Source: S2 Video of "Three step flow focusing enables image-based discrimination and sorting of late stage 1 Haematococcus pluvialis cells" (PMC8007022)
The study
The authors build a glass chip that aligns living algal cells in a stream, images each one without labels, and aims to separate late stage 1 cells (green with some red carotenoid in the centre) from a mixed population of strain SAG34-1b that also contains green stage 1 and red stage 2 cells.

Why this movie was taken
To show the sorting principle in real use. It is a single transmitted-light colour view from the validation camera (10x objective); there is no fluorescent marker, and colours come from natural pigments and the lighting. The sorting area has a cross junction followed by a Y junction; printed labels mark the "Sorted" (top left) and "Unsorted" (bottom left) sides. The inflow is probably at the right. Piezo-actuated pump chambers can send fluid pulses across the cross junction, triggered by cell size and grey value measured by a second camera. The small specks are not identified. Scale bar 100 µm; frame interval and playback speed are not stated.

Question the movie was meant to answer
What path does each cell take through the sorting area, and which outlet does it enter?

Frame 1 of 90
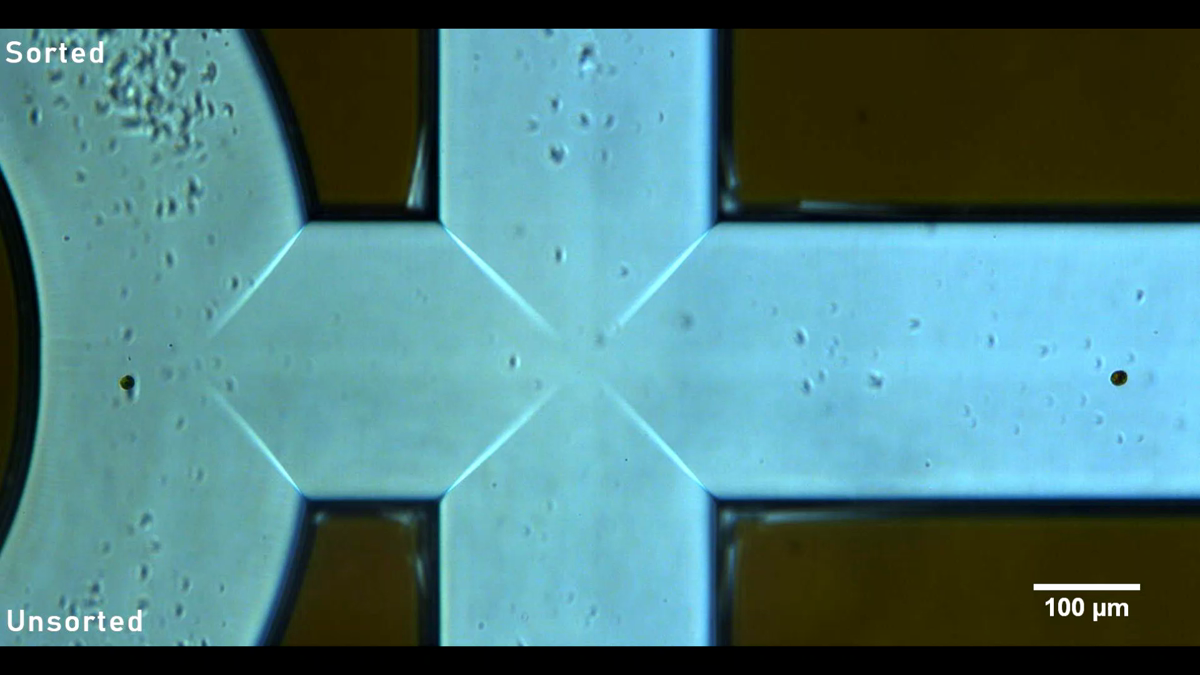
Two *Haematococcus pluvialis* cells are in the sorting area, one still in the probable inflow channel before the cross junction and the other already at the Y junction, where the outlets part. Each is a compact, rounded body roughly 15 µm across, dark because its pigments absorb the transmitted light. In this alga, chlorophyll dominates in growing stage 1 cells. Under stress, astaxanthin builds up in lipid droplets, typically around the nucleus first and then outward, so late stage 1 cells have a carotenoid centre inside a green periphery. The incoming cell looks dark and mottled inside, but I would not assign its stage at this resolution.

At this scale flow is normally laminar, so a cell should keep to its streamline and be carried passively; any flagellar swimming would probably be negligible. Both cells lie slightly to the Unsorted side of the channel midline, which would probably make that outlet the default. A fluid pulse across the cross junction should shift a selected cell onto streamlines feeding the Sorted outlet.

The movie tests whether that happens to each cell. This still shows neither motion nor a pulse, and the outlet of the leading cell remains undecided. The paler specks, densest in the Sorted branch, lack the cells' strong absorption and remain unidentified.

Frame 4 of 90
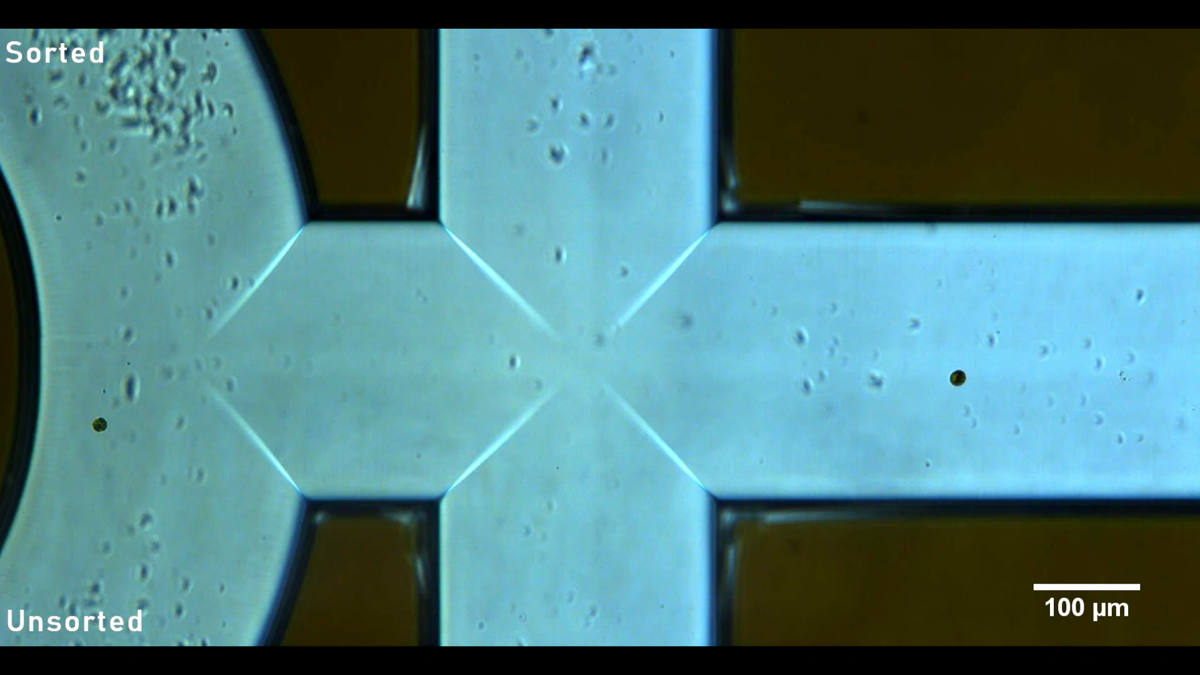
Flow is carrying both *Haematococcus* cells through the junction, which confirms the inflow side. The incoming cell has travelled about 150 µm toward the cross junction with almost no sideways drift, as expected for a passive body on a laminar streamline. The leading cell has turned toward the Unsorted branch, though it has not yet left view. It covered only about 50 µm, probably because the stream slows as it nears the facing wall and divides between two outlets.

Neither cell shows deflection by a pulse. The leading cell's slight offset from the midline may be enough to explain its turn, although any pulse it met earlier would have been missed.

Most larger pale specks stayed in place while the cells passed, so they are probably stuck to the glass; their density in the Sorted branch says nothing about current sorting. The incoming cell now looks rounder, perhaps because shear has rotated it, but its stage remains unclear.

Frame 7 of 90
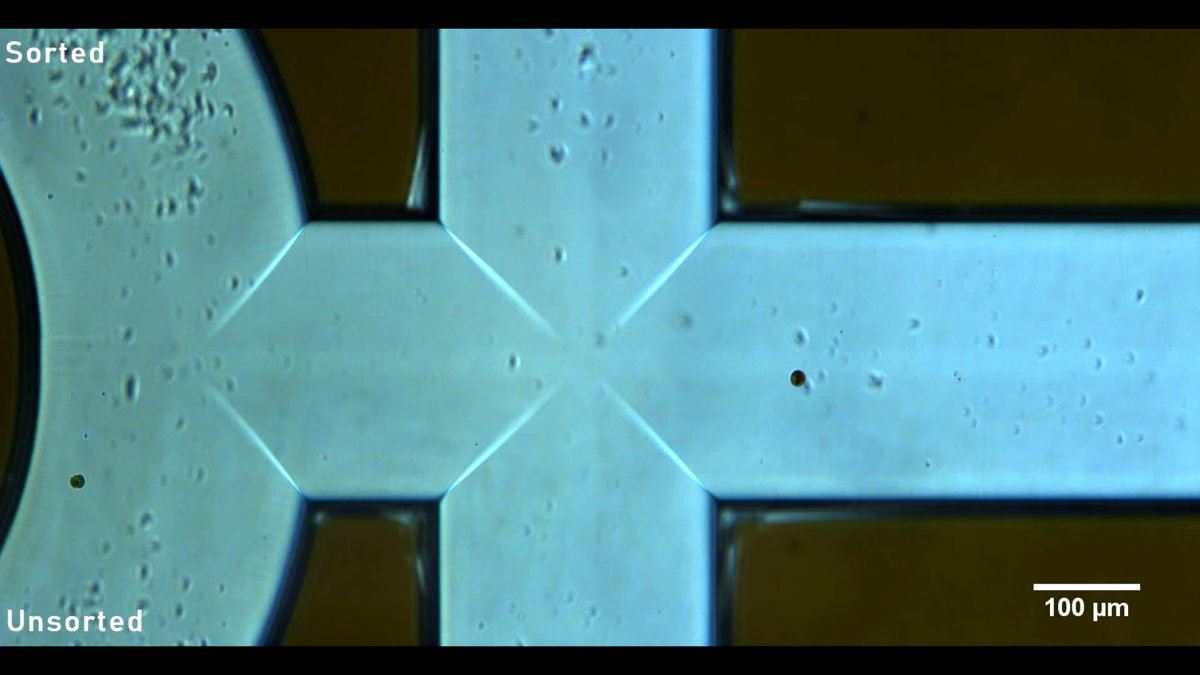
Both *Haematococcus* cells are still being carried passively. The incoming cell has advanced another 150 µm or so, with almost no sideways drift, and is about 75 µm short of the cross junction. A cluster of tiny specks upstream moved about as far along the same channel, so the flow, rather than flagellar swimming, accounts for the cell's speed. Both cells held still for part of the interval, probably a repeated video frame rather than paused flow.

The leading cell went about 60 µm farther into the Unsorted side, following the curve of the far wall, so its outlet is now nearly settled. It had no visible push here; an earlier pulse remains unexcluded.

The incoming cell absorbs more strongly than the leading one, which looks paler and more mottled. That could reflect more carotenoid, but focus and cell thickness could also explain it. No pulse has acted on the incoming cell yet; the cross junction is where its path could change.

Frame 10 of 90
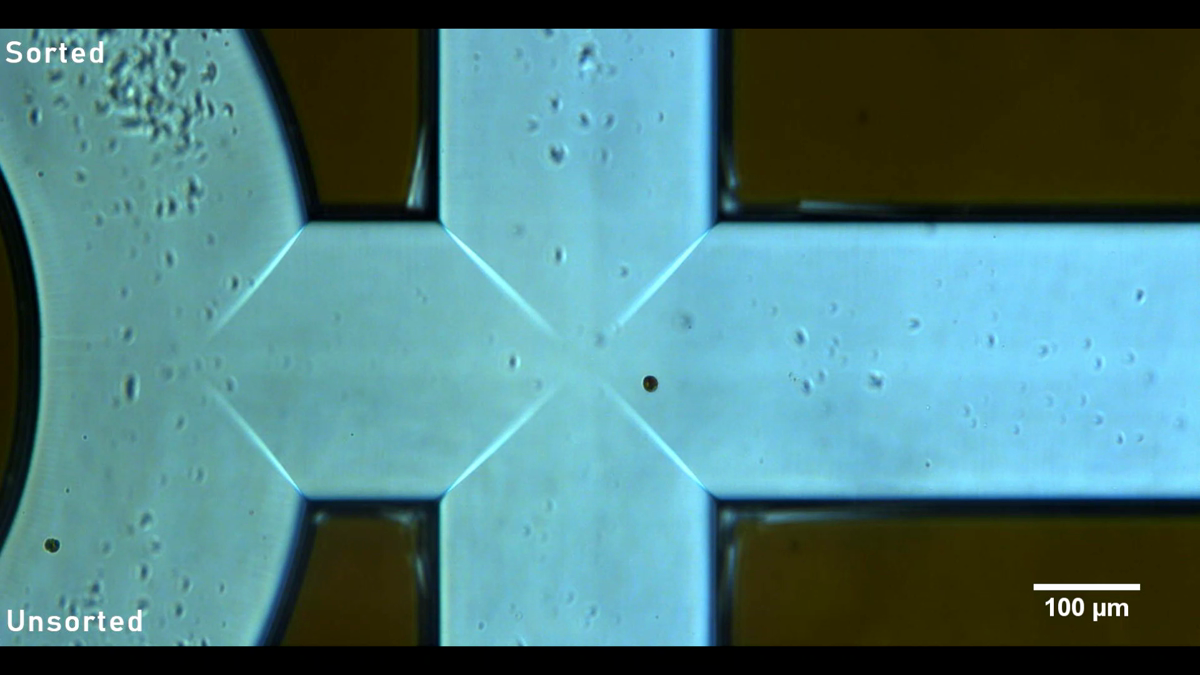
The incoming *Haematococcus* cell has entered the cross junction, where a pulse could displace it, but the main flow still governs its path. It advanced about 140 µm and drifted only some 5 µm toward the Unsorted side. A pulse across the junction should carry it sideways much farther, so none is evident yet. The small drift probably reflects streamlines spreading slightly where the side arms open. Tiny specks upstream travelled a little farther, about 155 µm, which would fit local slowing in this wider space.

The leading cell moved about 65 µm along the curved wall and is now entering the Unsorted branch, with no sign of return. Its outlet is effectively settled.

The cell in the junction is reddish-brown. Relative to the medium it passes more red than green light in its centre, and slightly more toward its edge as well, whereas the leading cell's edge passes more green. Carotenoid spread through much of the body would explain this and leans toward stage 2 rather than late stage 1, but focus and lighting keep its identity open.

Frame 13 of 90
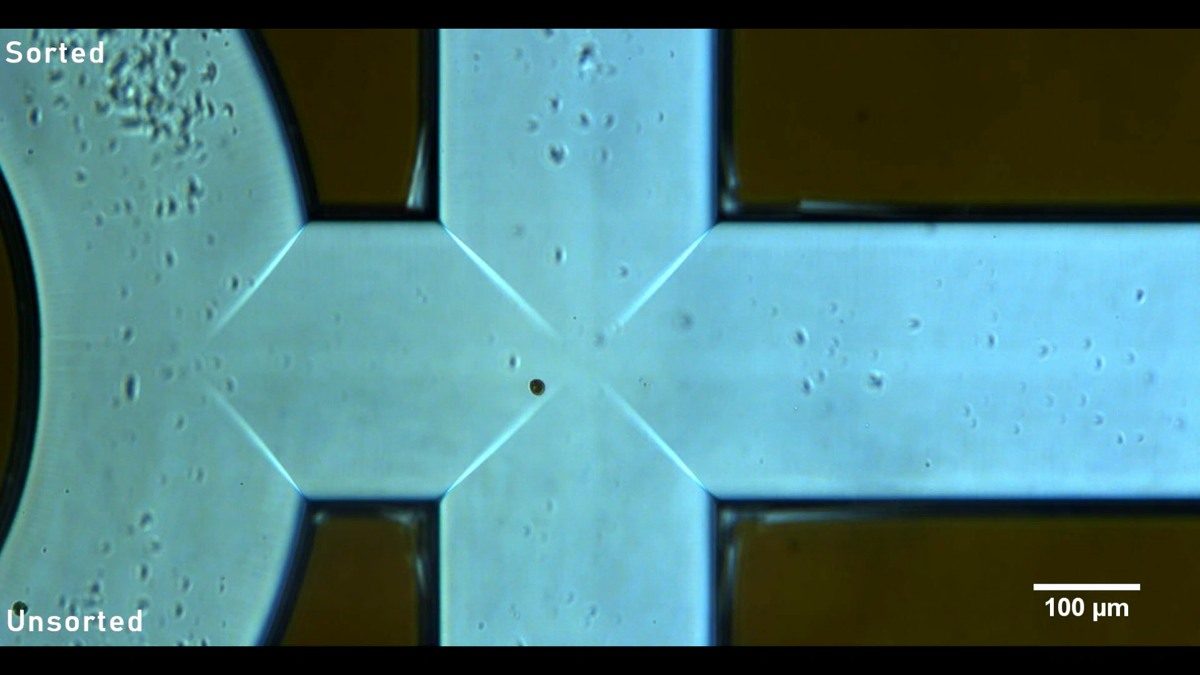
The second *Haematococcus* cell is crossing the cross junction as a passive passenger, and no sorting pulse has reached it. It has passed the junction's centre, moving about 105 µm forward but only some 3 µm toward the Unsorted side. A tiny drifting speck on the Sorted side of the midline travelled about as far, also without a clear sideways jump, so the fluid around the cell was not pushed across.

The cell slowed from about 140 µm over the previous interval, while tiny specks approaching from the narrower inflow covered about 140 µm. This supports local slowing where the stream spreads into the side-arm openings, rather than any action by the cell.

The leading cell moved about 65 µm deeper into the Unsorted branch and is about to leave view. The second cell probably follows unless a pulse comes before it leaves the junction. Its reddish-brown interior persists, which fits carotenoid but does not establish its stage.

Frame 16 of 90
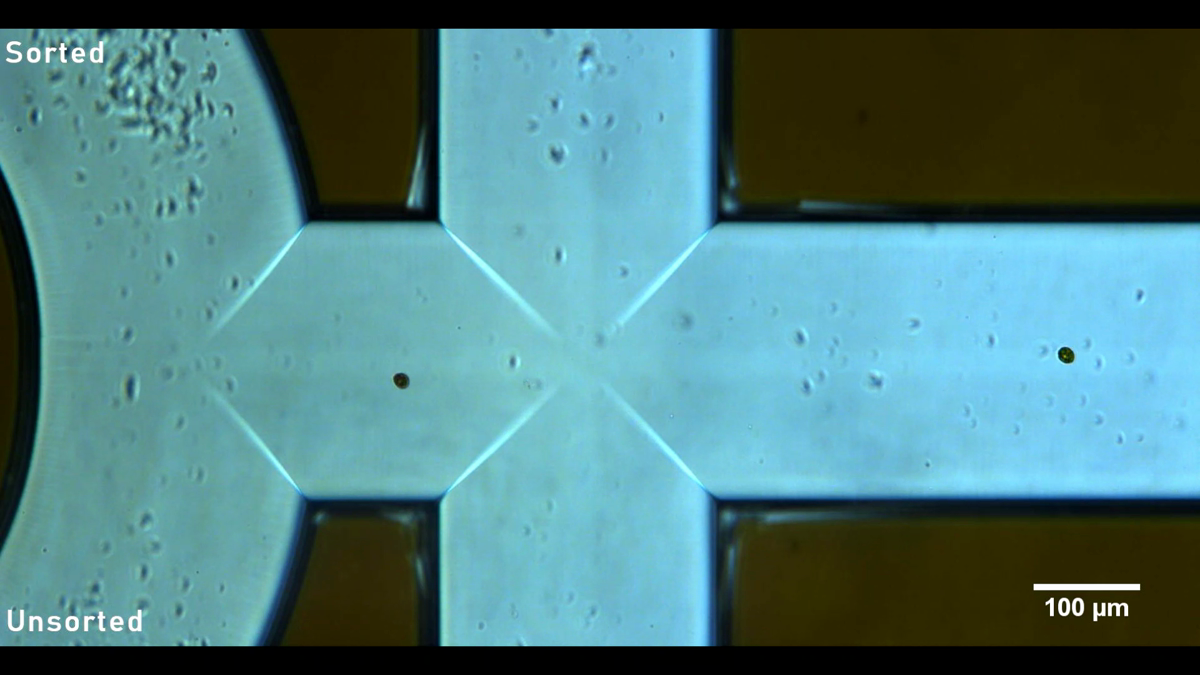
The second *Haematococcus* cell has passed the cross junction without being diverted, and flow is carrying it toward the Y junction. It moved about 130 µm forward and about 6 µm back toward the midline. A tiny speck drifting on the Sorted side also moved inward, from the opposite direction, so streamlines are probably reconverging beyond the side-arm openings. A pulse would push both the same way. The cell remains about 20 µm to the Unsorted side, so it will probably follow the first cell, which has now left view through the Unsorted branch.

A third cell, roughly 17 µm across, has arrived in the inflow, close to the midline and slightly on the Sorted side. Its interior is greener than the second cell's, with small bright patches, suggesting more visible chlorophyll and less carotenoid. Focus could alter this, so I would not assign a stage. Near the midline, its default outlet is less certain.

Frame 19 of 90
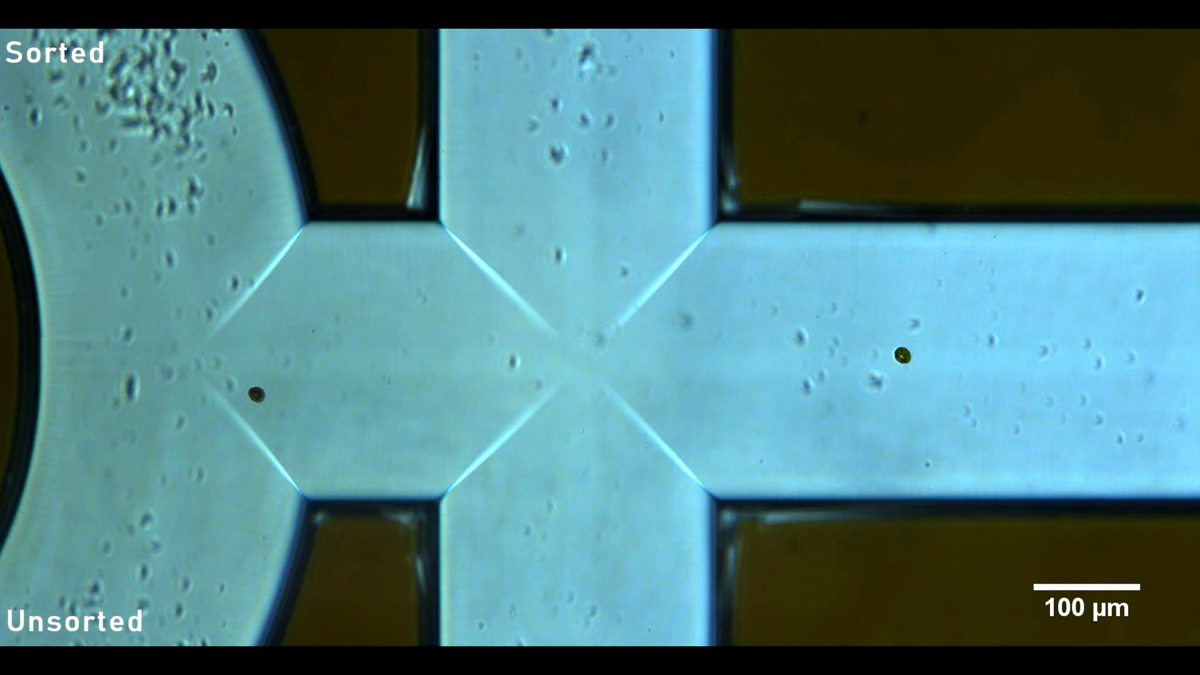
The flow is now steering the second *Haematococcus* cell toward the Unsorted branch, with no pulse involved. The cell has entered the Y junction, moving about 135 µm forward and 12 µm farther to the Unsorted side, so it is now roughly 33 µm off the midline. The drift came only as the cell reached the widening Y, well past the cross junction. Streamlines dividing between the outlets explain this better than a sideways push, so a modest starting offset is enough to set a default outlet. The cell has not yet entered the branch.

The third cell advanced about 150 µm with no measurable sideways drift and is some 170 µm short of the cross junction. It stays within a few micrometres of the midline, so a small pulse could probably tip it either way. It still looks greener than the second cell, consistent with more visible chlorophyll, though the background tint differs between their positions, and its stage remains open.

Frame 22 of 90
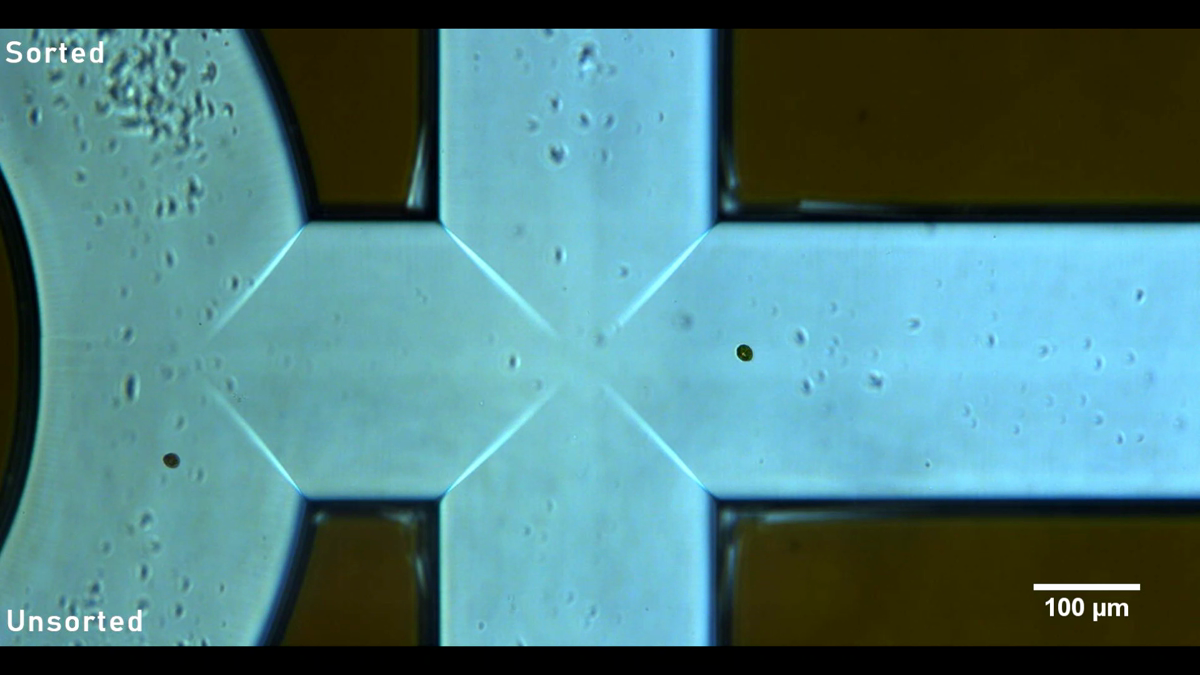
A pulse across the cross junction has begun, while the second *Haematococcus* cell is already past its reach. Two specks in the Unsorted-side arm, which had hardly moved or had been drifting outward, travelled about 15 and 20 µm toward the junction, and two specks in the Sorted-side arm left view. Fluid is therefore being driven from the Unsorted-side arm toward the Sorted-side arm.

The second cell was in the Y junction, so this push came too late to redirect it. It travelled about 100 µm and is now roughly 95 µm to the Unsorted side of the midline, following the dividing stream. It is faster than the first cell was here and keeps farther from the facing wall, probably missing the slow zone where the stream splits.

The third cell advanced about 150 µm and is some 25 µm short of the junction, about 7 µm to the Sorted side. It has drifted only about 2 µm, so it is about to enter fluid that is already moving sideways; the pulse was probably triggered for it. Its body is olive-green with a small bright, slightly warmer centre. Chlorophyll probably dominates, but some central carotenoid is possible.

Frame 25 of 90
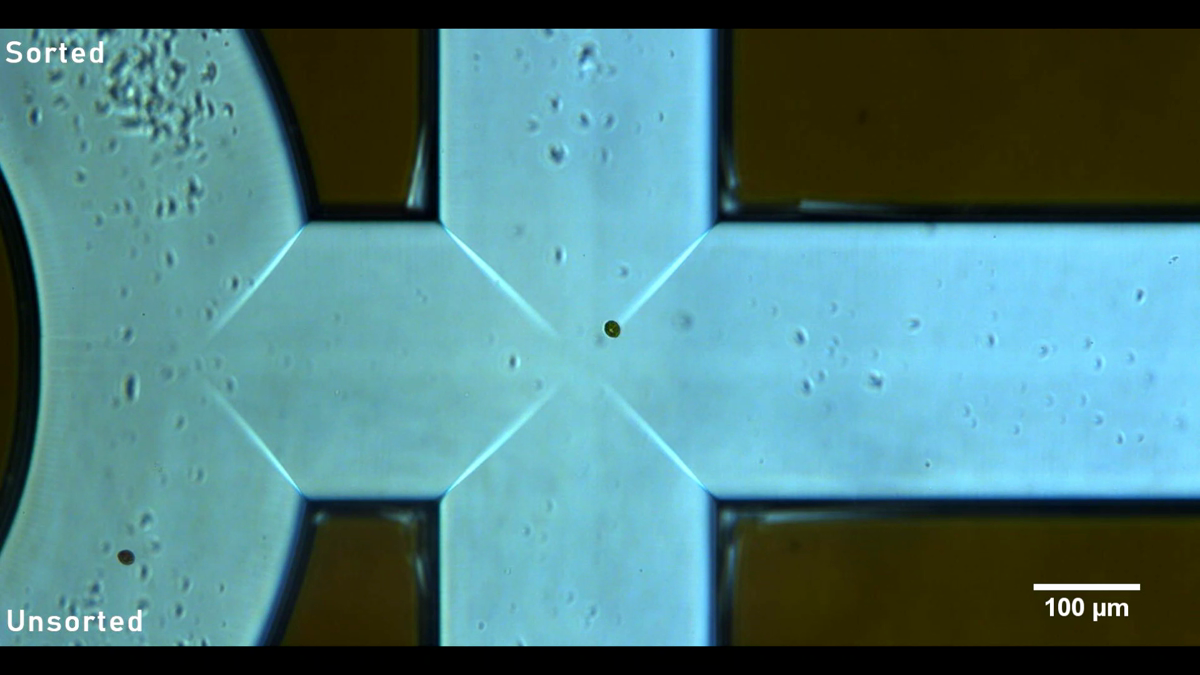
The pulse is now carrying the third *Haematococcus* cell toward the Sorted side, and the fluid around it moves the same way. On entering the cross junction the cell moved about 23 µm sideways while advancing about 125 µm, and it sits roughly 30 µm to the Sorted side of the midline. Two specks in the Unsorted-side arm moved about 37 and 25 µm toward the junction, and a speck on the Sorted side of the stream moved about 43 µm toward the Sorted-side arm. This shared displacement identifies a cross-flow rather than swimming, or spreading streamlines, which would send the two sides apart.

A pulse implies that the cell's size and grey value met the trigger. Its rim is green, while its centre, around a small bright patch, passes slightly more red than green light relative to the medium. Some central carotenoid in a chlorophyll-rich cell, as in late stage 1, would fit, but the colour is weak and the stage unproven.

The second cell travelled about 100 µm farther into the Unsorted branch, unaffected because it is far downstream. The third cell's outlet is still open.

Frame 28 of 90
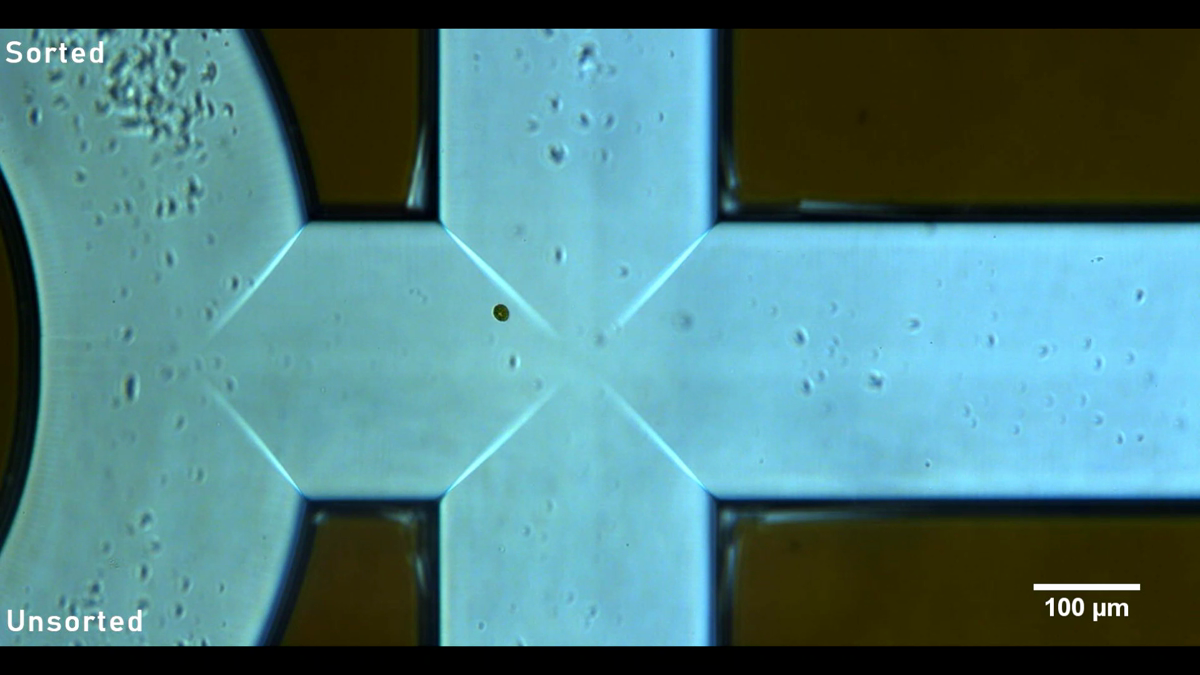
The pulse is still pushing fluid across the junction, and the third *Haematococcus* cell is being carried farther toward the Sorted side. It moved about 105 µm forward and another 15 µm sideways, putting it roughly 45 µm off the midline. A tiny speck nearer the Sorted-side arm shifted by a similar 14 µm, and the two specks in the Unsorted-side arm advanced a further 20–25 µm toward the junction. Cell and fluid therefore moved together. The second cell, undiverted, covered the same forward distance here with only some 3 µm of sideways drift, so streamline spreading alone is too small to explain this.

The sideways step was smaller than the previous one, for the specks as well, so the push is probably weakening, although the cell is also moving toward the downstream edge of the pulse zone. Its offset would probably select the Sorted branch at the Y junction, but it has not reached it. Its rim stays green around a bright, slightly reddish centre, so late stage 1 is possible but not established. The second cell has left view through the Unsorted branch.

